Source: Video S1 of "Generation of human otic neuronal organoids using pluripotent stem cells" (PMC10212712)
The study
The authors grow three-dimensional organoids from human embryonic stem cells, using stepwise culture conditions meant to follow the development of spiral ganglion neurons, the neurons that carry signals from the hair cells of the inner ear to the brain. They then examine the cells and their activity.

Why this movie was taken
It is part of the calcium imaging of whole living organoids at day 60 of differentiation, under spontaneous conditions (no glutamate added). The matching figure panel names H9 cells as the source; the movie itself is not labelled with a line. Cells are loaded with the calcium dye Fluo-4 AM (green, brighter when calcium rises) and imaged at room temperature on an inverted confocal microscope. There is a single panel. The methods give one image every 5–10 s; the printed clock runs from 0 to about 54.5 min. Scale bar 50 µm. A red outline marks a region at the right of the field; the paper does not explain it, and it is probably a region of interest.

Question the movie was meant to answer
Does calcium in the organoid's cells change over time without stimulation, and if so, where and with what timing across the field?

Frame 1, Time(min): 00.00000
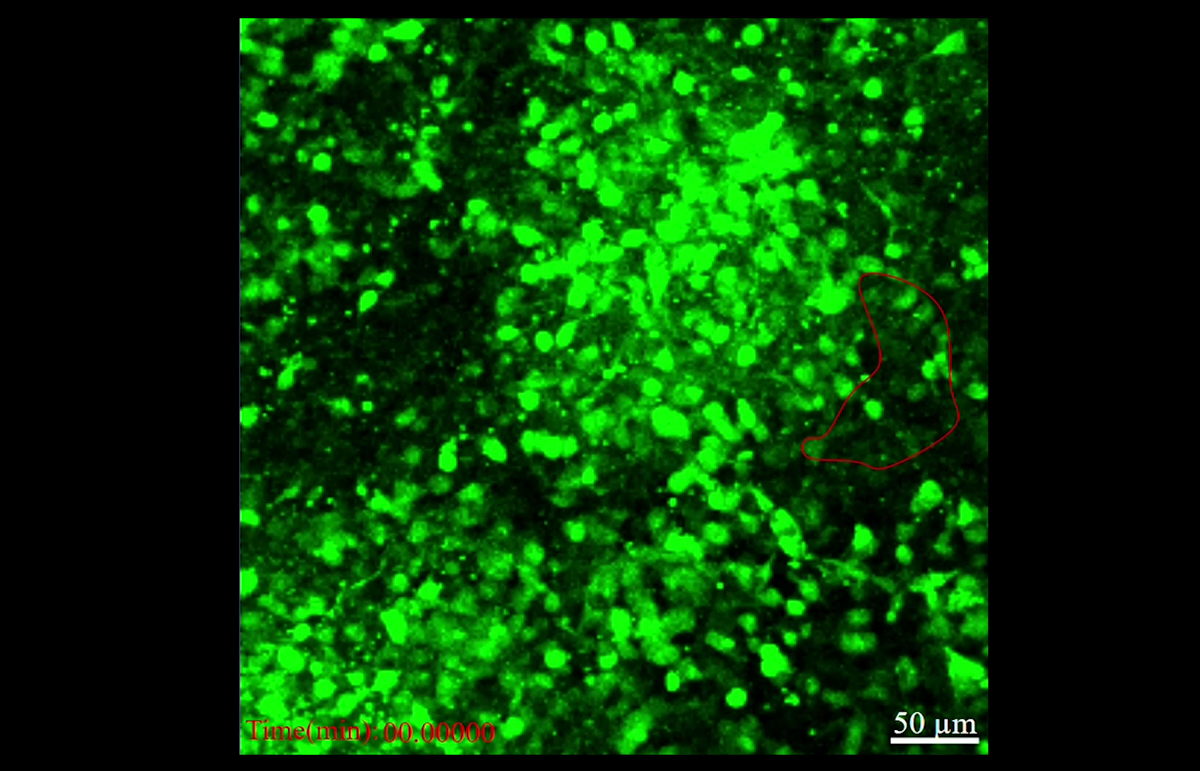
This organoid is a day-60 tissue grown from human embryonic stem cells toward spiral ganglion neurons, probably mixing neurons with glia-like or progenitor cells that Fluo-4 cannot tell apart. Living cells trap the dye when their esterases cleave its AM group, and it then brightens as cytosolic calcium rises. Neurons normally keep that calcium very low with pumps and exchangers. It climbs when spikes open voltage-gated channels, when transmitter receptors open, or when the ER releases its store; glia and progenitors rely more on the store route, giving slower transients that can spread between neighbours. In the developing cochlea, such spontaneous activity drives these neurons before hearing begins. With no glutamate added, the recording asks whether this tissue generates any by itself; images 5–10 s apart can catch slow transients and waves but not single spikes.

At time zero the cells are alive enough to retain dye: rounded somata about 10–15 µm wide crowd a dense central cluster and the lower tissue, a few send out thin processes, and sparser, dimmer tissue lies between, including the outlined region. Brightness here mixes calcium with dye loading, packing and depth, so the brightest cells are not necessarily active. Many are near saturation, which could hide further rises; the dim areas would show one best.

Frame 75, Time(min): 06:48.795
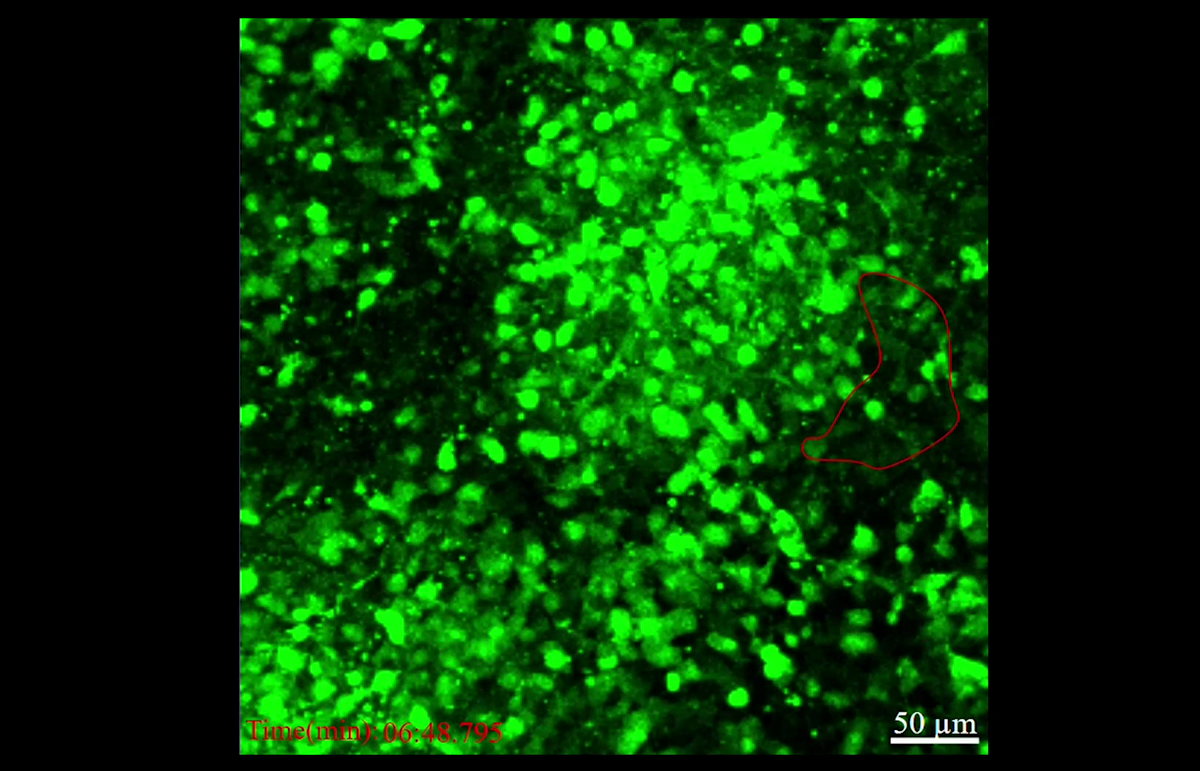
Single cells are already raising and clearing calcium without any stimulus. At the edge of the lower tissue one cell nearly doubles its Fluo-4 signal within one image at 00:41, falls back over the next two minutes, and rises again at 03:18. A second, beside a large saturated soma in the same tissue, flashes at 04:31 and 06:33, each time rising within an image or two and fading over tens of seconds. Tissue drifting through focus would not give this steep rise and slow decay in one place while the cells around it stay level, so these are probably true transients: calcium entering through channels or leaving the ER, then being pumped away. Neurons, glia and progenitors can all do this, so the signal does not name the cell type.

The events stay local. No wave passes to neighbours, and the outlined region keeps its few moderately bright somata at a flat baseline. Meanwhile the diffuse signal between somata fades slightly and some cells sharpen, so the tissue has probably also settled a little through the focal plane, with some bleaching or dye loss.

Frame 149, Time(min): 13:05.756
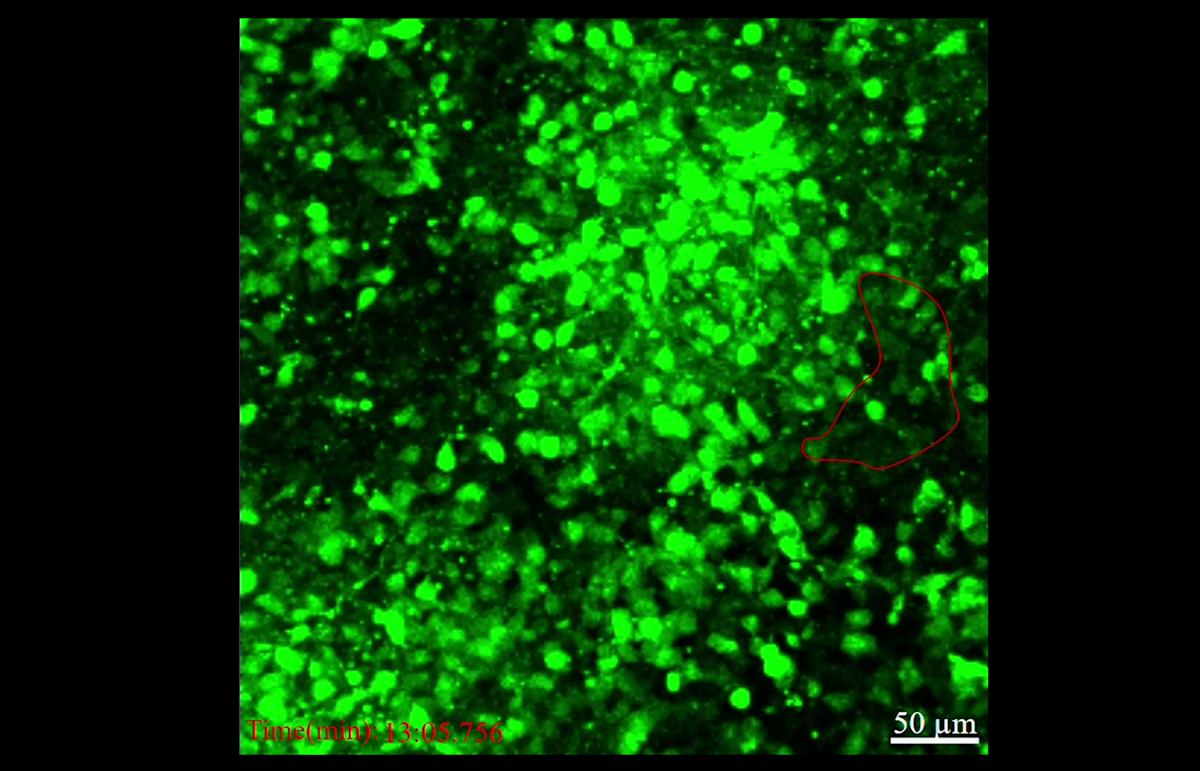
The organoid's spontaneous calcium activity continues, sparse and confined to single cells. A rounded cell just below the central cluster brightens until it saturates between about 08:15 and 09:30, then dims over the next minute, while the larger bright cells around it do not change with it. A soma at the cluster's left edge rises abruptly at 09:07 and again near 12:25. The slower event would suit prolonged store release or sustained entry, the quicker ones a brief opening of channels, but the dye cannot separate these routes. No front passes between neighbours, and the outlined region stays flat.

Such scattered activity could be intrinsic. In the developing cochlea, supporting cells release ATP, which raises calcium in their neighbours and promotes inner hair cell firing, and the hair cells then drive spiral ganglion neurons with glutamate (PMC13237392). Whether any such input exists here is unknown, and room temperature probably slows channels and pumps.

Haze between somata thins and fine strands stand out below the cluster, which suggests slight settling through focus. The strands could be neurites or glial processes.

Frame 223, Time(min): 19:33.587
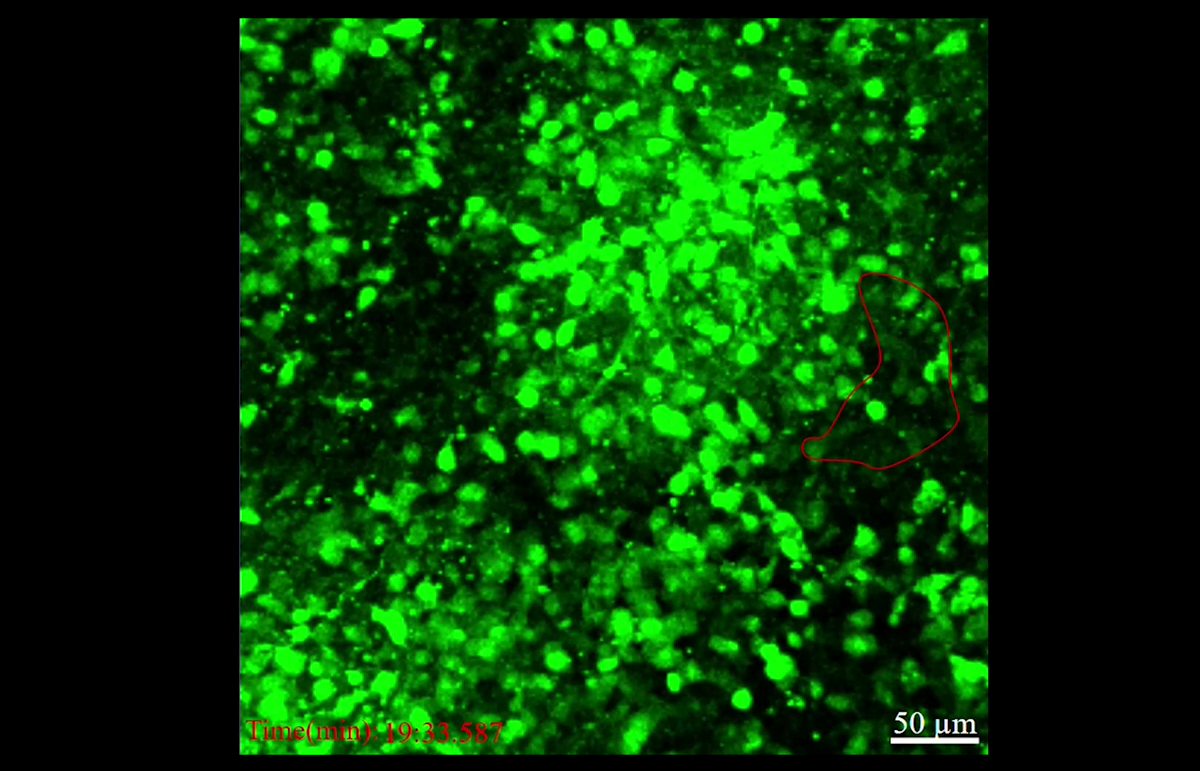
A calcium wave sweeps the outlined region. At 17:30 its cells are at baseline; at 17:38 many brighten together across about 90–100 µm, from the cluster's edge through the dim tissue; by 17:46 more somata at the margins have joined and the active patch spans about 95 by 130 µm. More than a dozen cells take part, the strongest about tripling their signal or more. Most are half recovered by 17:55, a few last longer, and nearly all are at baseline by 18:28. The outline matches much of this territory, so it was probably drawn around the event.

The later start at the margins suggests spread between cells, at least several micrometres per second, though images 8 s apart cannot trace its origin. In cochlear supporting cells, ATP acting on P2Y receptors releases store calcium through IP3, and IP3 also passes through gap junctions (PMC13237392). Glia or progenitors could do the same here; neurons sharing a burst of synaptic input remain possible. The saturated soma inside the outline cannot report a rise.

Elsewhere single cells keep their own timing: the cell beside the large lower-tissue soma flashes at 14:04, 15:43 and 18:11.

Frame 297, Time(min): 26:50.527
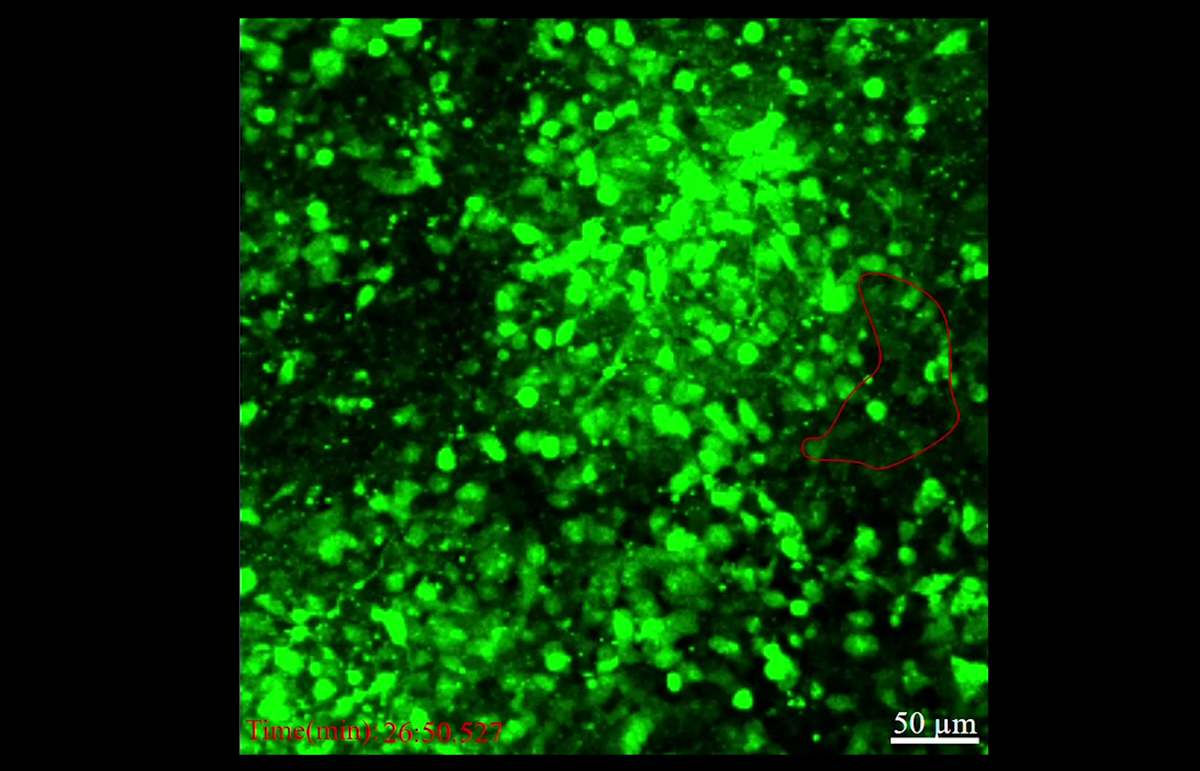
After the wave the outlined region returns to a quiet baseline, while individual cells elsewhere stay active. At the edge of the lower tissue one cell now rises repeatedly, with peaks near 19:50, 22:02, 23:49 and 24:39, and its signal between peaks stays raised, as if each new rise comes before the last is fully cleared. The cell touching it rises once, at 20:39, on its own schedule. The cell beside the large lower-tissue soma flashes at 20:39 and 21:12. A cell at the margin of the field behaves differently: it climbs over about half a minute to a peak near 22:43 and takes roughly another minute to fall.

This range, from sharp flashes to slow humps, suggests more than one calcium source or cell type. Sharp rises suit channel opening and slow ones suit release from the ER, but that is a guess. No second wave forms, so whatever linked the outlined cells at 17:38 did not recur.

The general signal fades by about two percent and some somata below the cluster look less solid; settling through focus, bleaching or dye export would all do this.

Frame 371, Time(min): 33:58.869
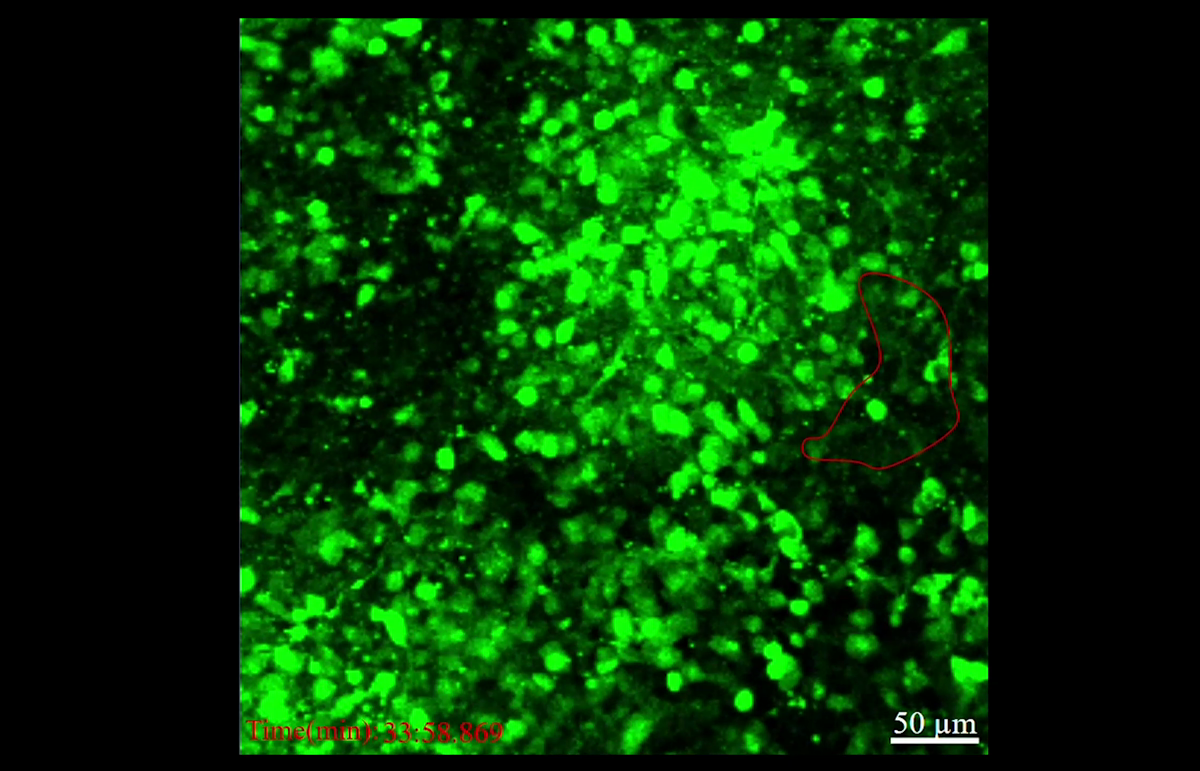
Calcium activity is sparser in this interval but does not stop. The cell beside the large soma in the lower tissue gives one of its clearest transients: between 29:44 and 29:52 its signal rises by more than half, loses about half of that gain within half a minute, and is close to baseline again about a minute after onset. Pumps and exchangers therefore still clear calcium at room temperature. Another cell in the lower tissue flickers briefly at 31:39. Neither event passes to its neighbours, and the outlined region stays flat.

The tissue itself keeps shifting slightly. Thin processes above the outlined region and within the upper cluster, which had been getting clearer, now fade, while a process in the lower tissue looks more continuous and a soma beside it more solid. These gradual, opposite changes without recovery suggest cells and processes passing through the focal plane rather than retracting, growing or signalling. They differ from the transients, which rise within an image or two and then decay.

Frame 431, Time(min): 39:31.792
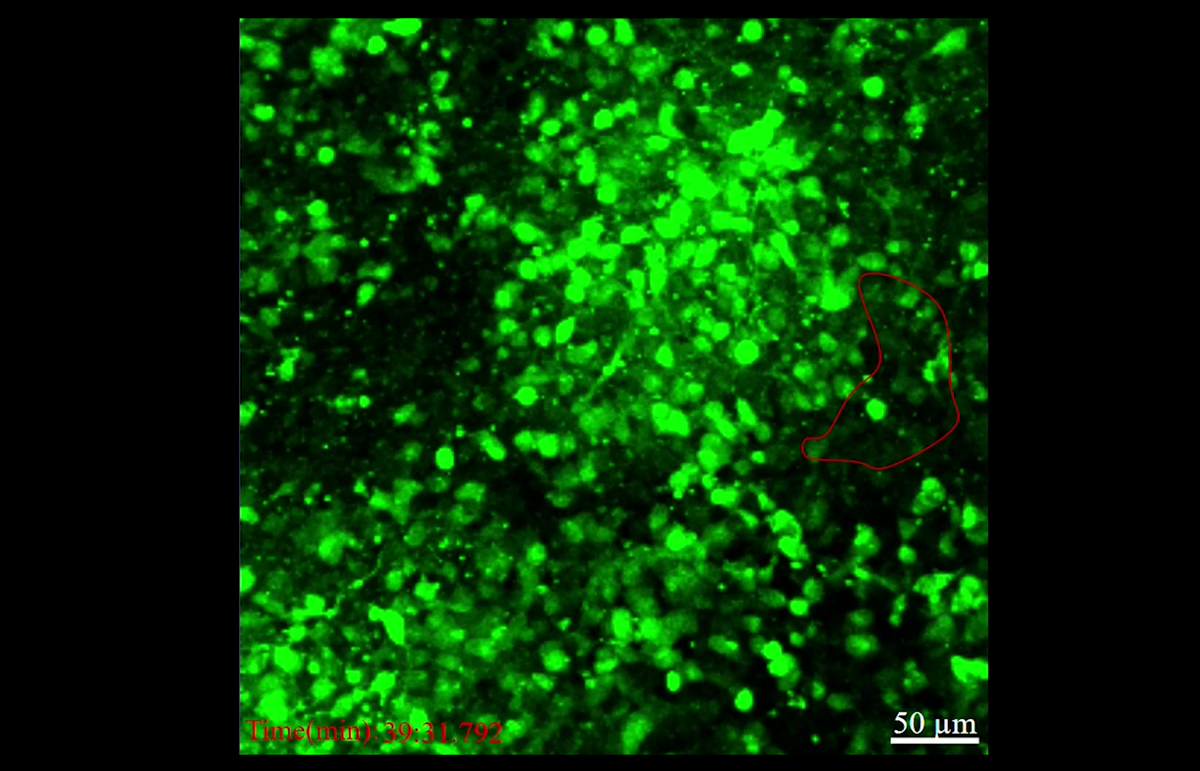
Two kinds of calcium-dye change now appear side by side. Brief transients continue in single cells: a cell between saturated somata at the cluster's left side flashes at 36:41 and is nearly back to baseline one or two images later; a faint cell in the dim tissue left of the cluster stays raised for about a minute from 35:44 and rises again near 38:10; the repeatedly active lower-tissue cell flashes at 39:15. None recruits its neighbours.

One soma at the lower edge of the central cluster behaves differently. From about 36:45 to 38:35 its bright outline widens from about 12 to 14 µm, and it has not recovered by 39:31. A sustained rise could come from store release followed by calcium entry, or from failing pumps in a stressed cell that is also swelling. Equally, a wider part of the soma may have moved into focus, and near saturation a small rise in brightness can make a cell look larger. The cells touching it do not follow.

Much of the tissue dims slightly, consistent with dye loss, bleaching or settling. The outlined region shows no further wave.

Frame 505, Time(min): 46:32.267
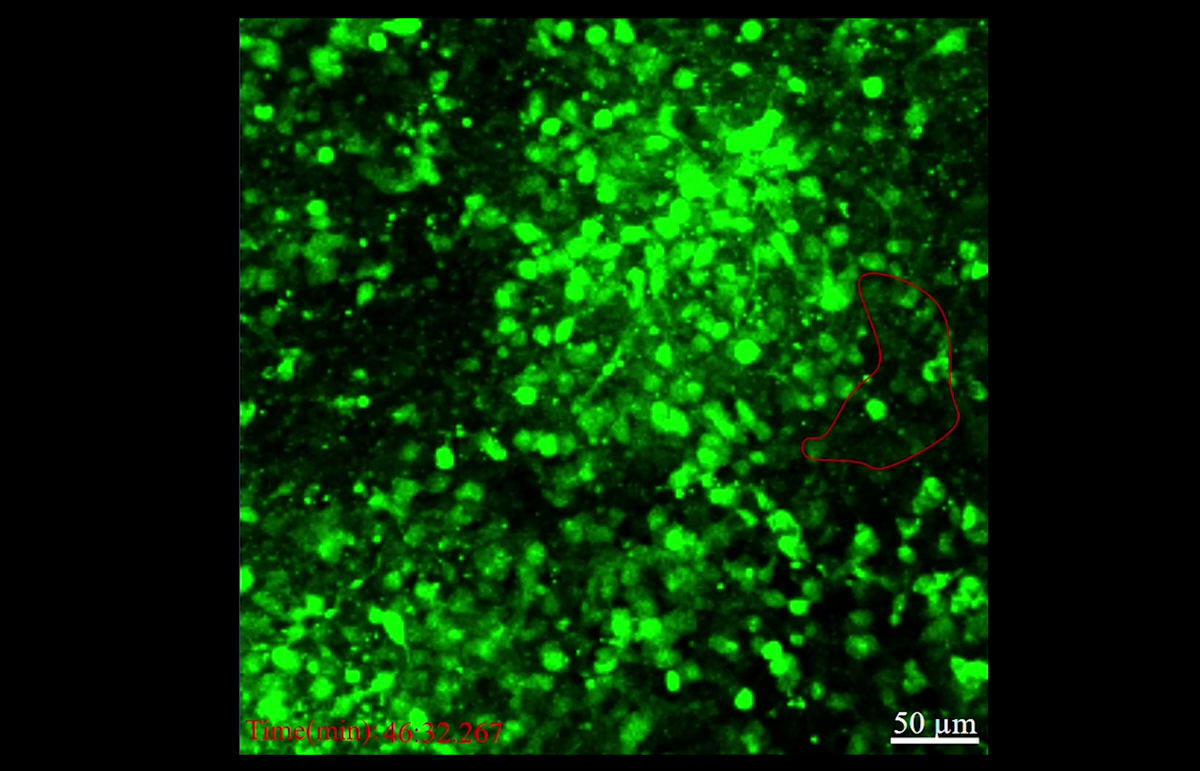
Single-cell calcium events continue as the recording passes 40 minutes. A cell near the top edge of the cluster rises for about half a minute from 42:58 and again at 45:18; the repeatedly active lower-tissue cell flashes at 44:29. Below the outlined region, a wedge-shaped cell wedged between brighter somata starts to brighten at 45:59, climbs by about three quarters, and is still raised at 46:32 while the somata on either side stay level. These staggered timings fit cells signalling on their own rather than sharing a driver, and no wave returns to the outlined region.

The soma that widened at the lower edge of the central cluster stays about 14 µm wide. The transients seen in other cells are cleared within a few minutes at most, so a single transient is unlikely here; sustained entry, failing pumps or a wider part of the soma in focus remain open, and the lack of further swelling favours focus. Near saturation, a partial recovery could be hidden.

In the lower tissue a bright soma shows a thin tapering process beneath it, as a longer process nearby breaks up and fades, probably both moving through the focal plane.

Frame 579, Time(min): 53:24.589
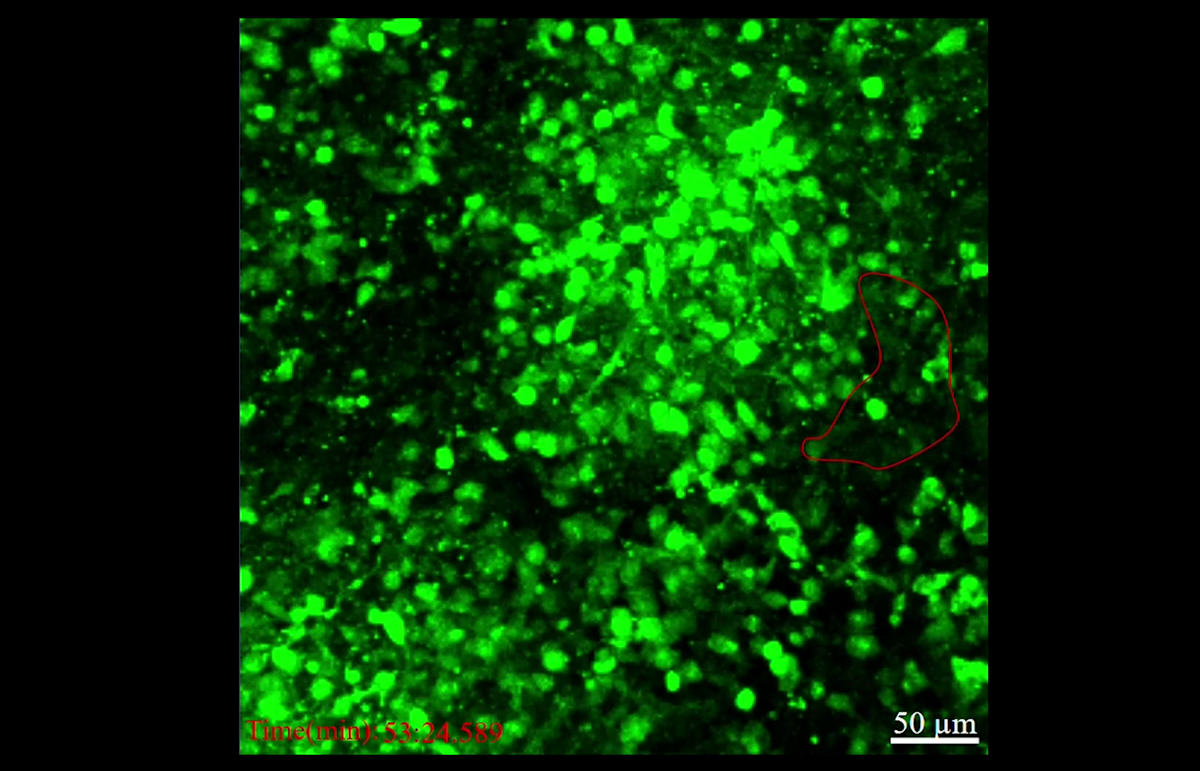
The wedge-shaped cell below the outlined region now clears its calcium: its signal falls back to near baseline by about 47:20, some 80 seconds after it began to rise, which makes a true transient likelier than a focus change. Other cells fire alone. A soma at the cluster's left side rises at 47:55 and 49:01, and a cell in the lower tissue nearly doubles its signal at 50:15 and loses most of that gain within half a minute. The repeatedly active cell nearby rises moderately at 50:23, close enough in time to suggest a link, but it has fired many times without this partner, so coincidence is as likely. No front links larger groups and the outlined region stays quiet.

Over the same minutes a curved cell in the upper cluster becomes slightly more solid and stays so, while rounded somata at the cluster's left edge dim. The tapering process beneath the lower-tissue soma fades, and a fine strand beside the outlined region becomes easier to follow; neither shows a growing tip. These slow exchanges still suggest cells passing through focus, although a small sustained calcium rise in the curved cell cannot be excluded.

